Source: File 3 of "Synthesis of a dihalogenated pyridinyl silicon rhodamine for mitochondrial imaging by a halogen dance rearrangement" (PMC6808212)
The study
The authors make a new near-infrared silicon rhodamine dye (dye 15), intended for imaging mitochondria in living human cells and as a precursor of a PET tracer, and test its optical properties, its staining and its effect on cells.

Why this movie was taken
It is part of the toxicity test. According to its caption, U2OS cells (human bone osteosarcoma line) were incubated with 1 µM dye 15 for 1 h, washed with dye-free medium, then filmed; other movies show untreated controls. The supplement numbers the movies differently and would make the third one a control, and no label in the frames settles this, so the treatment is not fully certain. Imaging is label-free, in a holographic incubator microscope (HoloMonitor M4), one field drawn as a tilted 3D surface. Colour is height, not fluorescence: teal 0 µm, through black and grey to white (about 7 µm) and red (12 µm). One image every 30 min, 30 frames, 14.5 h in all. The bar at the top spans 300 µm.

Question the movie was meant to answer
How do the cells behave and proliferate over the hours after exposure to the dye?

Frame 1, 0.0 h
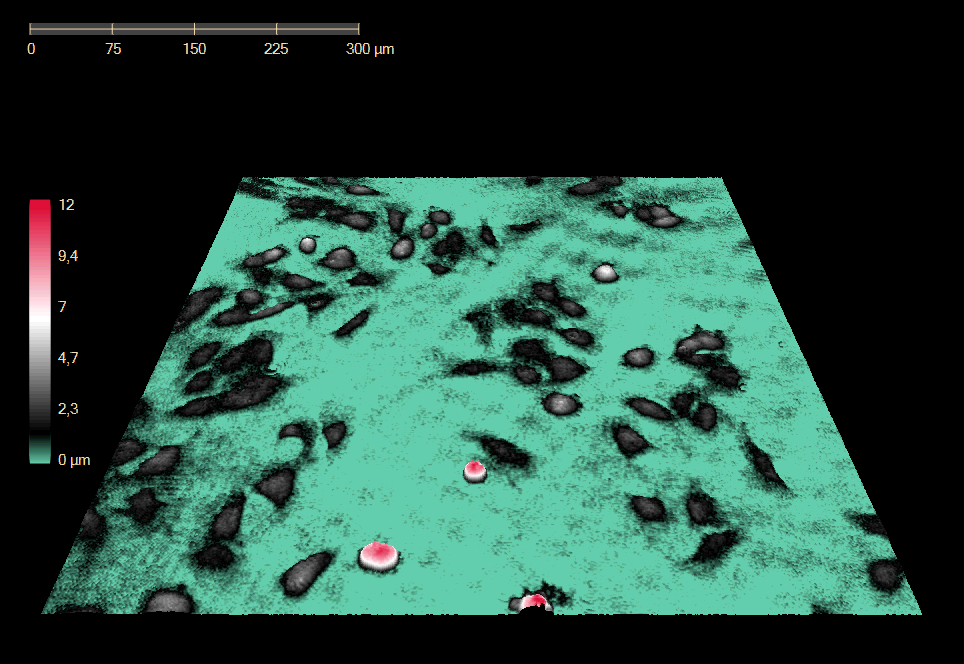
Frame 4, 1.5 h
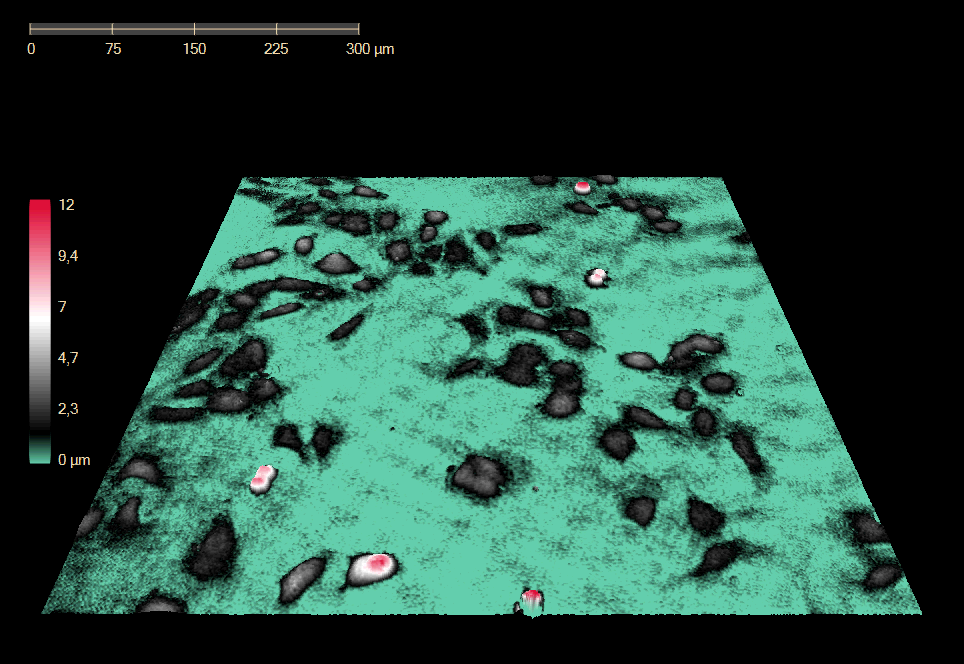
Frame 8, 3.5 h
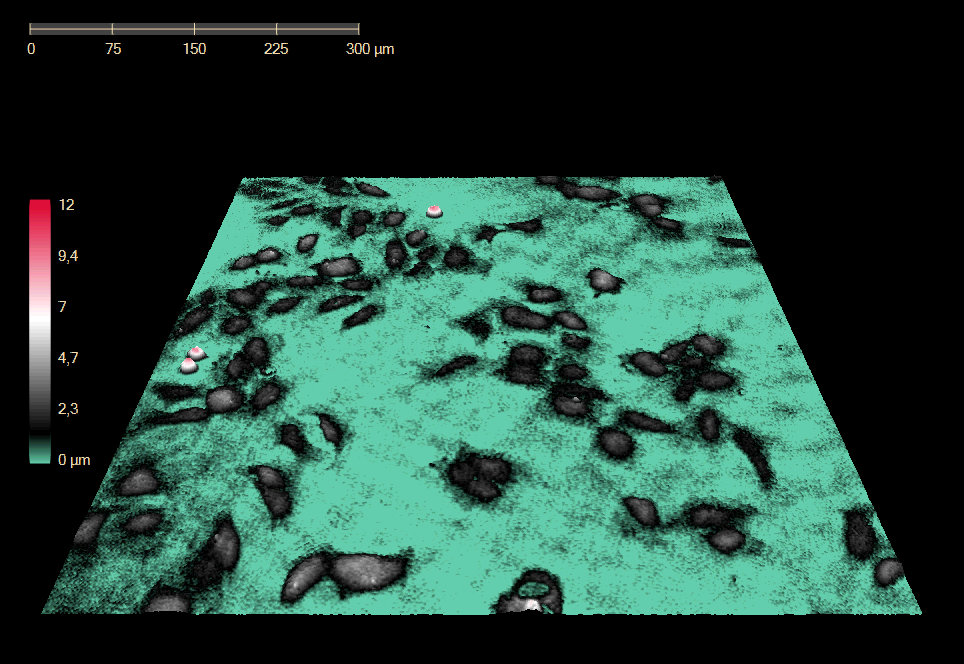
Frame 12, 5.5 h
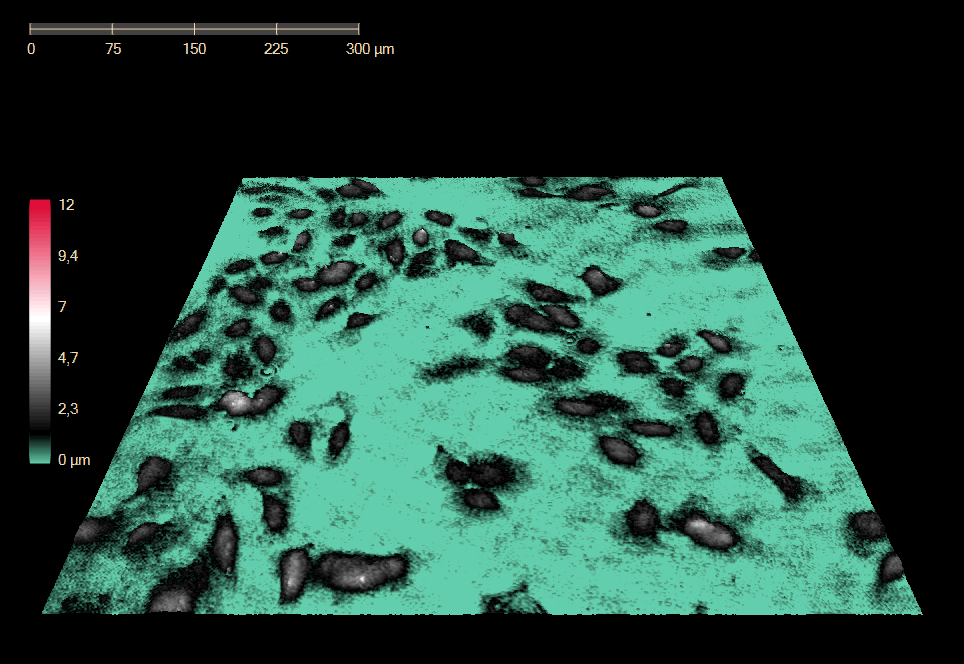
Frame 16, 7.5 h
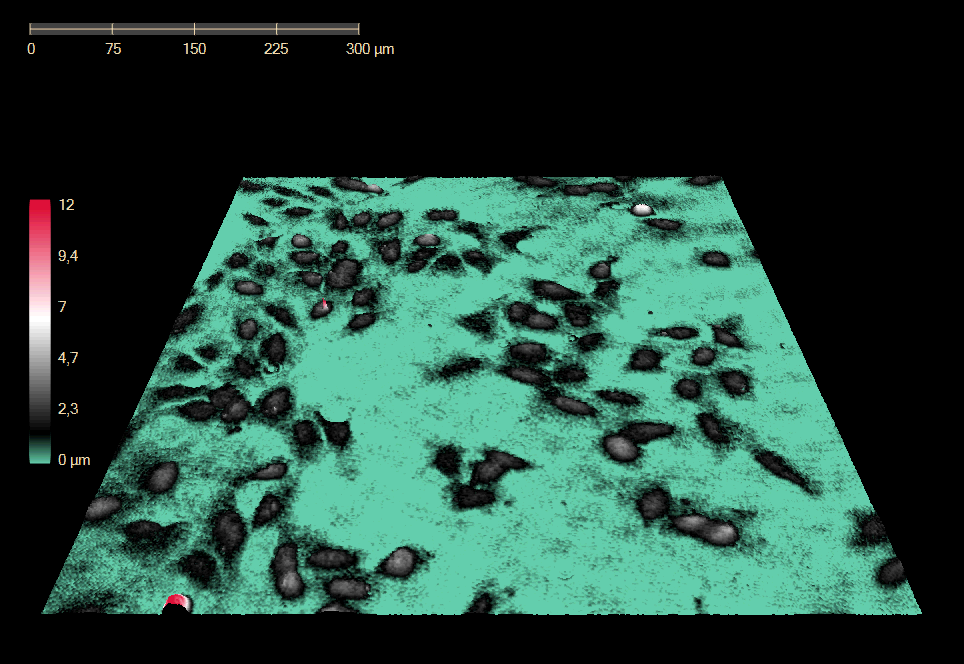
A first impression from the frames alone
A cell from the oversized dome enters mitosis only about 10 h after the dome flattens, which argues against a simple three-way division. The dome is round from 0.0 to 2.0 h, sinks at 2.5 h, shows seams at 6.0 h and is three cells by 7.5 h. The rightmost of these is isolated enough to follow. It lies flat from 8.5 to 11.5 h, is a tall dome at 12.0 h and two domes at 12.5 h. If the dome had been a mitosis, this cell was born at about 0-2.5 h and ran a whole cycle in roughly 10-12 h, against a U2OS doubling time of a little over a day. The earlier notes preferred tripolar division and did not use this interval. It shifts the weight toward a clump of existing interphase cells attaching late, or a large multinucleate cell that slipped out of mitosis or was multinucleate already and was later pulled apart by traction (cytofission). A truly shortened cycle in an abnormal daughter is the rarer alternative.

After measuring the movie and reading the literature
Cell from large dome divides ten hours later
A large rounded cell or clump flattened and came apart into three cells, and one of the three rounded up and began dividing about ten hours later, which is probably too soon if the dome itself had just divided, so the dome may simply have been cells that were already there.

The untested part comes first: there is no nuclear label and no frame before 0 h, and there is one such lineage. Whether the dome was a mitosis cannot be settled here.

What is seen holds. At the left front a smooth dome about 11 µm high stands from 0 to 2.0 h, sinks at 2.5 h, spreads as a sheet, shows seams at 6.0 h and is three cells by 7.5 h. The rightmost is isolated: its steps never exceed 7.6 µm and its former partners stay 38-63 µm away where scored. It is flat until 11.5 h, a tall dome at 12.0 h and two domes at 12.5 h. So one of three products enters mitosis; one does not by 14.5 h, and one leaves view.

If the dome were a completed mitosis, this cell ran a cycle in 9.5-12 h. The paper's cell count implies doubling near 30 h, and in this movie 0 of 4 ordinary daughters divided again within about 13 h, two of them by an inferred identity. That is fair evidence against an ordinary birth at that time. I favour pre-existing cells contracted together, or an already multinucleate cell, at about even odds; a delayed tripolar mitosis with one short daughter cycle keeps about 30%.

Two parts of the first interpretation need correcting. Mitotic slippage does not escape the timing problem, since a slipped cell must also replicate. And the seamless sheet does not require one cytoplasm: in 2 of 7 ordinary divisions compared the daughters look merged for hours and then part.

Measurements against my reading: the dome is as smooth and tall as a mitotic cell; its size excess is 1.58 times a local reference but only 1.21-1.38 times by depth regression; and the dividing cell's size fits a true daughter growing with a doubling of 17-24 h.

The two domes of 12.5 h then come back together, the dip falling from 0.48 to 0.14 to zero through 14.5 h. Given those 2 of 7, an unresolved pair is likelier than failed cytokinesis.

A dome that stays round for hours and later resolves into several cells also occurs in File 4, captioned control (1 of 3 other movies), so nothing here points to the dye, and treatment labels conflict. The paper reports only pooled division frequency and duration. Three-way division, re-fusion and survival of progeny are known. This is a sound caution about calling a three-way division, not a discovery.

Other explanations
1. Delayed abnormal (tripolar) mitosis with one short daughter cycle, ~30%. For: smooth mitotic-height dome, volume suits a large mother, three products. The late seams do not count against it: 2 of 7 ordinary divisions also leave daughters merged in the height map for hours before parting. Against: no three-lobed stage at 30-min sampling; next mitosis in 9.5-12 h against 0 of 4 ordinary daughters.
2. Mitotic slippage, then cytofission, ~12%. A cell that slips at ~2.5 h must also replicate before dividing at 12 h, so the interval argues against this as much as against rival 1; the first reader missed that. Nuclei of one cytoplasm should cycle together (inference), but only 1 of 3 pieces is seen dividing.
3. Non-mitotic rounding of one ordinary cell from stress, ~5%: would not readily yield three cells.
4. Tracking or rendering error, ~3%: small steps and 38-63 µm gaps.
After the 12.0 h mitosis: two touching daughters not resolved ~65%; failed cytokinesis or re-fusion ~35%.

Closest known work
Nearest: PMC3071733 (opened by passages): live imaging of chrysotile-treated HK2 cells; tripolar mitoses give three daughters, or daughters fuse in telophase or cytokinesis and divide multipolarly next time. Same: three products, re-fusion, next mitosis. Differs: labelled spindles, asbestos; no early next mitosis in the passages read.
PMC6721694 (opened by passages): MGC-803 and MCF-7; slippage, cytokinesis failure and fusion followed to the next division, spontaneous fusion 0.2-0.4%. Differs: heat stress, other lines.
PMC13325660 (opened by passages): spontaneous tripolar mitosis in MCF10A (~1-2%), progeny survive (99.4%), cytokinesis failure common. Differs: no U2OS, no short interval in the passages read.
PMC10551030 (opened by passages): label-free U2OS dataset with multipolar divisions; no such second mitosis in the passages read.
Left as new: only the 9.5-12 h interval in one unlabelled lineage, whose starting point is uncertain. Other search hits were seen only as openings; the cytofission search gave no close match.

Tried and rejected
Volume as a test of clump versus tripolar division: not decisive; flat cells lose volume below the height threshold (three cells sum to 2382 µm³ at f16, 1861 at f17, against ~3300 for the dome), and the size excess depends on the reference (1.58x local, 1.21-1.38x regression). Missing seam as proof of one cytoplasm or of re-fusion: rejected by 2 of 7 ordinary divisions. Dip values for the 8.5 h division: discarded, neighbour included. An object entering at the front edge at f14-f17 as the source of the tracked cell: rejected, not near it. Oversized dome in File 4 at (660,260): in crowded debris, not usable. A File 5 crop missed its target and was not used. No complete search for second divisions was made in any movie; the 0 of 4 base rate is small and 2 of the 4 rest on an inferred identity.

